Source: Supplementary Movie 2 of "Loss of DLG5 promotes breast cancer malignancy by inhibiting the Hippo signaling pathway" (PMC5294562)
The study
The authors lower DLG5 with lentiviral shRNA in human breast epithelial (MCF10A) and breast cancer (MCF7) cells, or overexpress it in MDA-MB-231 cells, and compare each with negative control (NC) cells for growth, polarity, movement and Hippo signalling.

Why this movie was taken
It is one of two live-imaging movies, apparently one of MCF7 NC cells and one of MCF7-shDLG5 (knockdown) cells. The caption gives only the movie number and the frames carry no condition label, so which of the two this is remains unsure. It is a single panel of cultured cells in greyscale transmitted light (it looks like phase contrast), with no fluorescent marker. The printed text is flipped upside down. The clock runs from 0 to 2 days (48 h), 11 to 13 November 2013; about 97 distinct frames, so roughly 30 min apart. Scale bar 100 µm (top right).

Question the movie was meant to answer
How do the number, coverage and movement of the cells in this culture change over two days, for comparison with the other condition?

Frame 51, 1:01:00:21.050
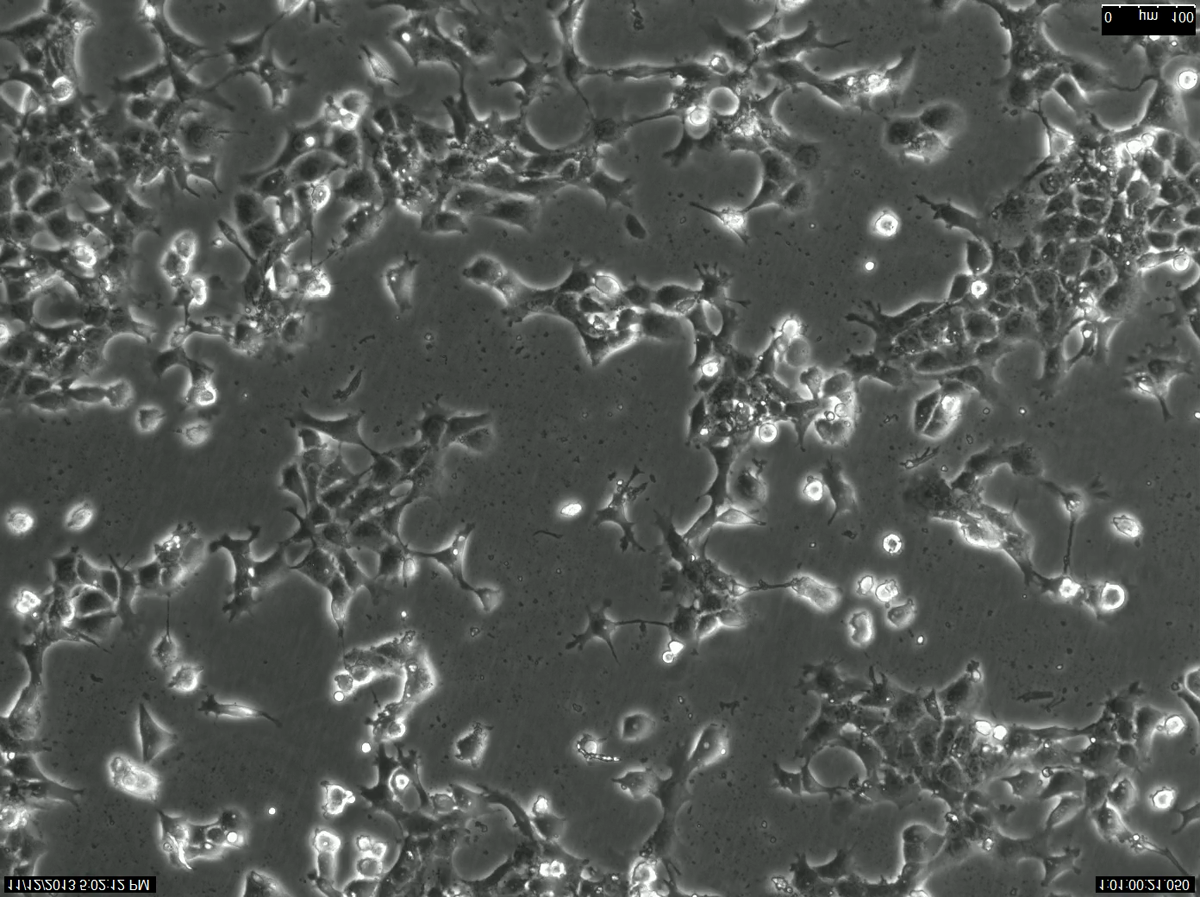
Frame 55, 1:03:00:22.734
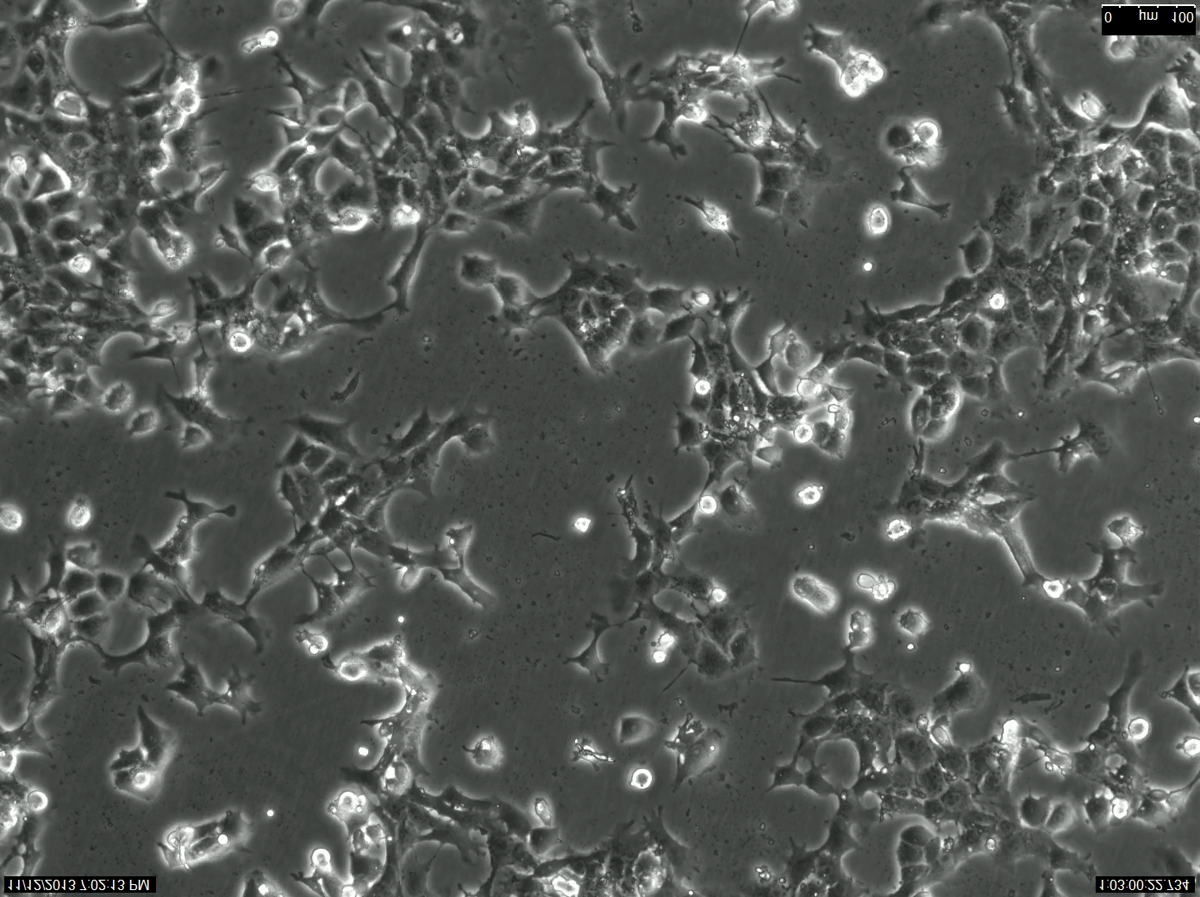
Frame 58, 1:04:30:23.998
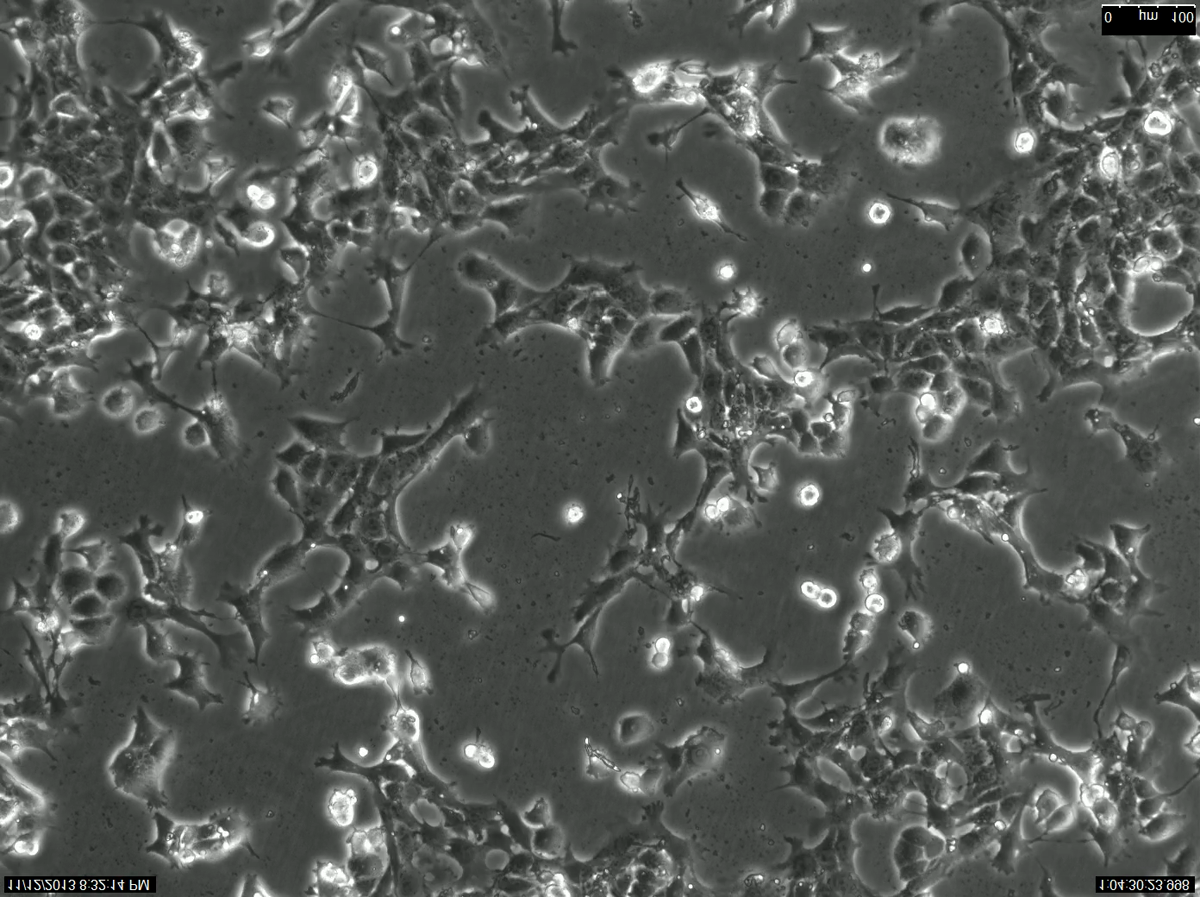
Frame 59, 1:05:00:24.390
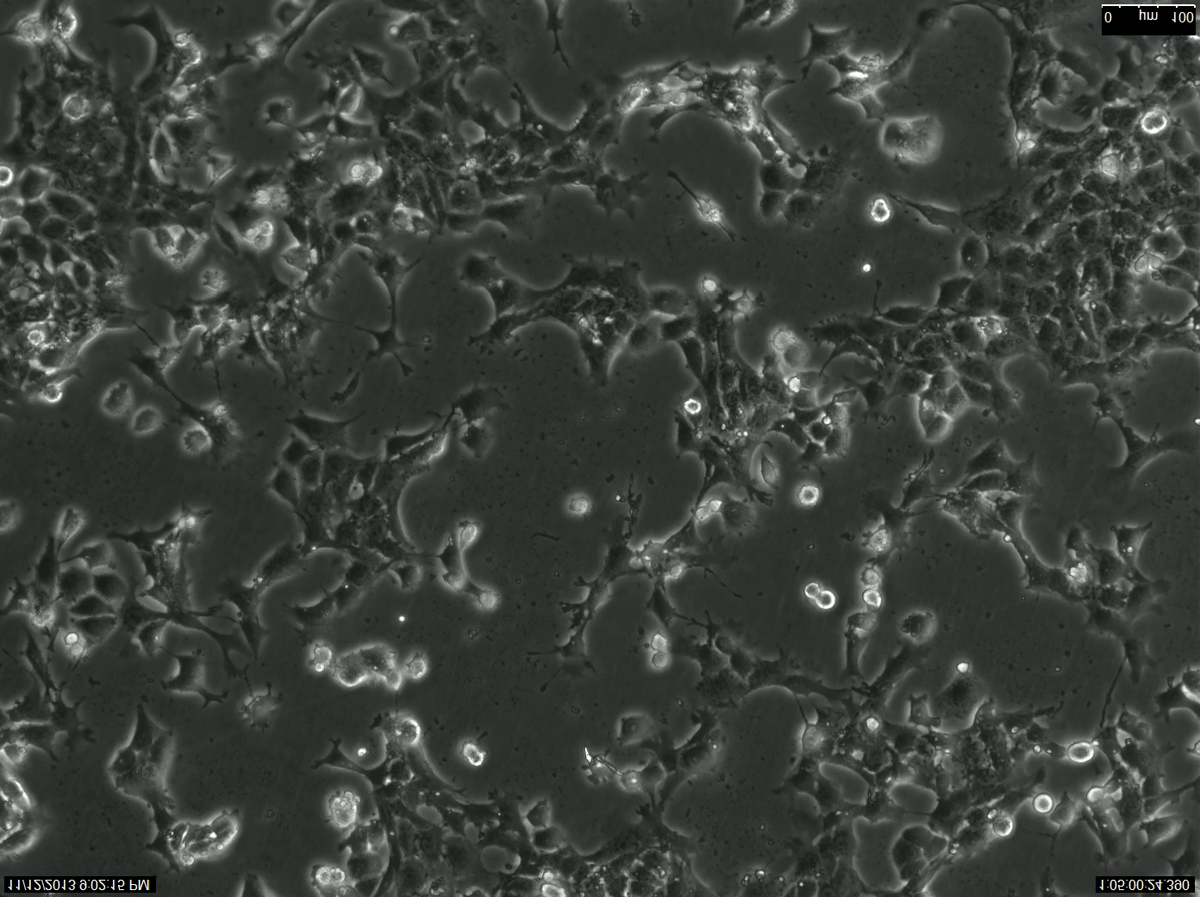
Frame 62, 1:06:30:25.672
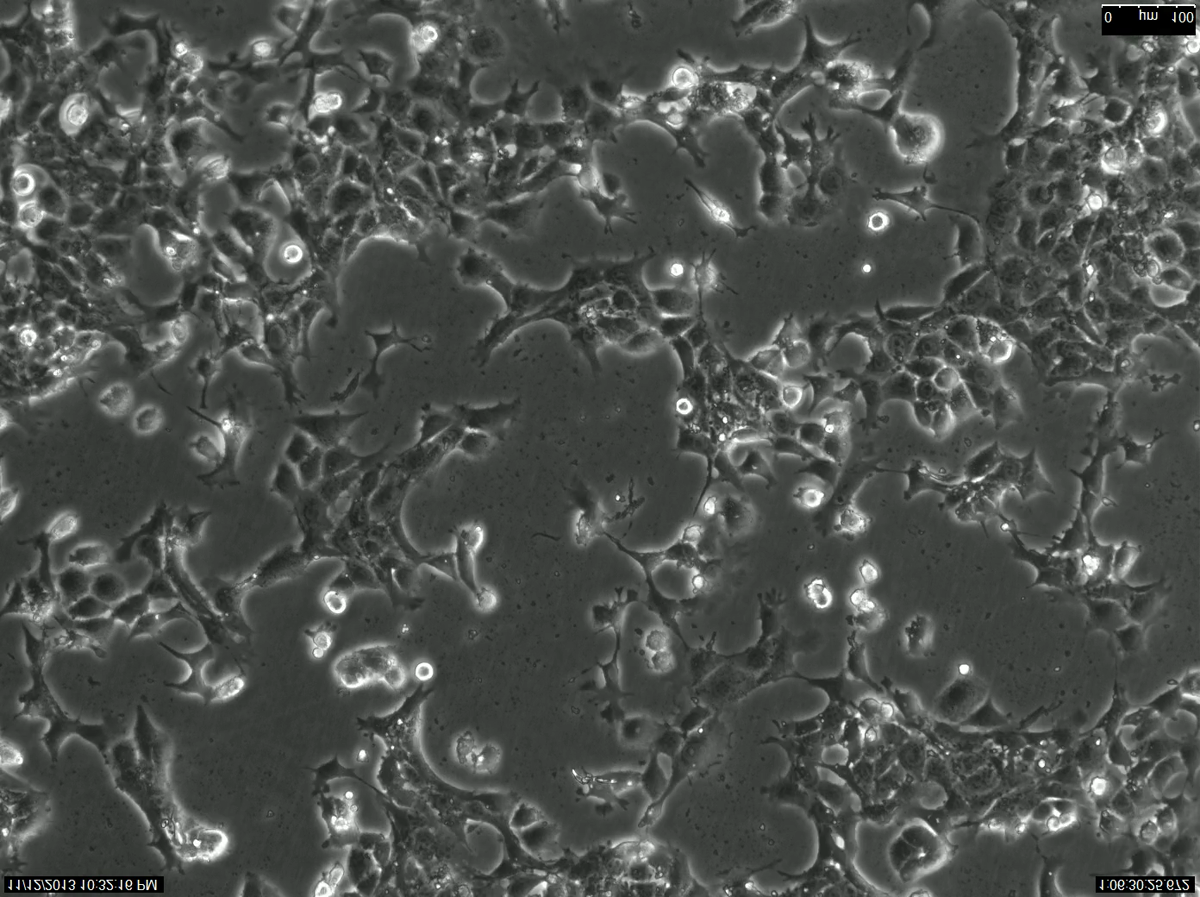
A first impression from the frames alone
Two compact cells that never spread widely each appear to divide again. The frames show one bright sphere becoming a doublet at about 25 h and a compact pair that stays attached but narrow. The upper member becomes a tight sphere and then a doublet near 41.5-42.5 h. The lower rounds near 46-47 h and shows a sharp central boundary at 48 h. In adherent epithelial cells, poor spreading usually lowers YAP/TAZ activity and slows cell-cycle entry. Cycling in a poorly spread pair with little neighbour contact would suggest growth partly uncoupled from spreading, which is relevant to a DLG5/Hippo study. The lineage is inferred from position at 30 min spacing, and the last division is less certain than the first.

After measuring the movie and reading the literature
Two small sister cells both divided on schedule
In one family of breast cancer cells sitting in a gap in the culture, both of two small sisters (2 of 2) divided again after about 17.5 and 22 hours, within the usual range for this cell line, after growing to a size that by hand measurement overlaps eight nearby colony cells.

The key test of the interpretation, spread area against time to division in many isolated cells of both conditions with a YAP marker, was not run and cannot be run fully on these movies. What follows concerns one family.

The observation is real: 2 of 2 sisters divide again. A compact mother becomes a doublet at 25.0 h. Her daughters stay side by side through exposure changes. The upper one becomes a sphere and then a doublet at 42.5 h. The lower one is a sphere at 46-46.5 h, cleaved at 47.0 h, with a clean border at 48 h. Both new pairs re-flatten, so these look like true divisions rather than folds or dying fragments. Drift is small and no frames repeat.

The inference drawn from it is not supported. The cycles last about 17.5 and 22 h; tracked control MCF7 cells have a median of 24 h, with 10-40 h accepted as normal (PMC13082645). By hand-fitted ellipses the daughters grow from 345-435 um2 at frame 64 to about 810-970 um2 before division, overlapping eight colony cells at 441-1307 um2. That size comparison is weak. An automatic outline gave about 330-430 um2 before division, although it left out the pale margin, and the colony cells were hand-chosen at earlier frames. The same tracking study reports far larger MCF7 areas (mean 4586 um2). So the cells may be small; what is missing is any sign that small size should have stopped or delayed them.

Contact is not absent: the sisters touch, and neighbour processes reach or approach them. Low crowding is expected to favour YAP activity, since in MCF10A nuclear YAP rises with area but falls with crowding (PMC5289939).

Comparison cases are few. One other small isolated cell in this movie divides at frame 84. In Movie 1 a compact cell divides once, but its daughters had not divided again 18.5 h later, and another pair was ambiguous. This would fit slower control growth, chance, or the first reader's idea, and cannot separate them.

Fig 2C matches this movie to the knockdown row by eye. The text reports faster proliferation and more active YAP after knockdown, so repeated division is expected. Seen: lineage, timing, compact shape. Untested: YAP state and any uncoupling of growth from spreading. Best filed as ordinary proliferation.

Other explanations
1. Growth partly uncoupled from spreading through DLG5 loss and YAP (about 0.05). For: this is very probably the shDLG5 culture, with more nuclear YAP reported after knockdown (nuclear images in MCF10A) and TEAD activity in both lines; smaller automatic areas; the NC compact pair did not re-divide in 18.5 h. Against: normal timing, hand areas like colony cells, a compact NC cell also divides once, no YAP or cell-cycle marker, and low crowding itself favours nuclear YAP in MCF10A (PMC5289939). The test needed, area against interdivision time in many isolated cells of both conditions, was not done.
2. Loss of shape-dependent growth control in a tumour line, unrelated to DLG5 (about 0.05). Plausible from established knowledge; untested here.
3. Folds or fragmentation mistaken for division (below 0.01): smooth spheres, paired daughters that re-flatten with a lasting border.
4. Mistaken lineage (below 0.02): continuous positions at every frame from 42.

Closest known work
Nearest opened: PMC13082645, over 6,300 MCF7 cells tracked with lineages; control cycle median 24 h, 10-40 h normal. Same line and same kind of measurement, and both our intervals fall inside; differs in irradiation, no DLG5, and much larger reported areas (mean 4586 um2). What is left as new: only that this one shDLG5 family was followed, which adds no new principle.
PMC5294562 (opened, source): same movie, faster proliferation and YAP activation after knockdown; no lineages.
PMC5289939 (opened): in MCF10A, nuclear YAP rises with cell area and falls with contact and crowding; other line, no division times.
PMC9323815 (search abstract only, not opened): on micropatterns, large breast cancer cells had more DNA synthesis, so size dependence is not simply absent in cancer cells.

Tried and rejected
A first candidate site (x 780-980, y 490-690) holds other small cells, one dividing at frame 84, but its timing did not fit the reported pair. Automatic outlines were judged unreliable; their smaller values are reported above because they go against my size reading. Movie 1 isolated pair as a repeat: spheres seen, division not demonstrable. Searches found no paper on DLG5 and spreading-independent division. Not run, with no calls left: outlines on time-matched colony cells, a count of size against division in both movies, and full-rate viewing of the mother before frame 42.

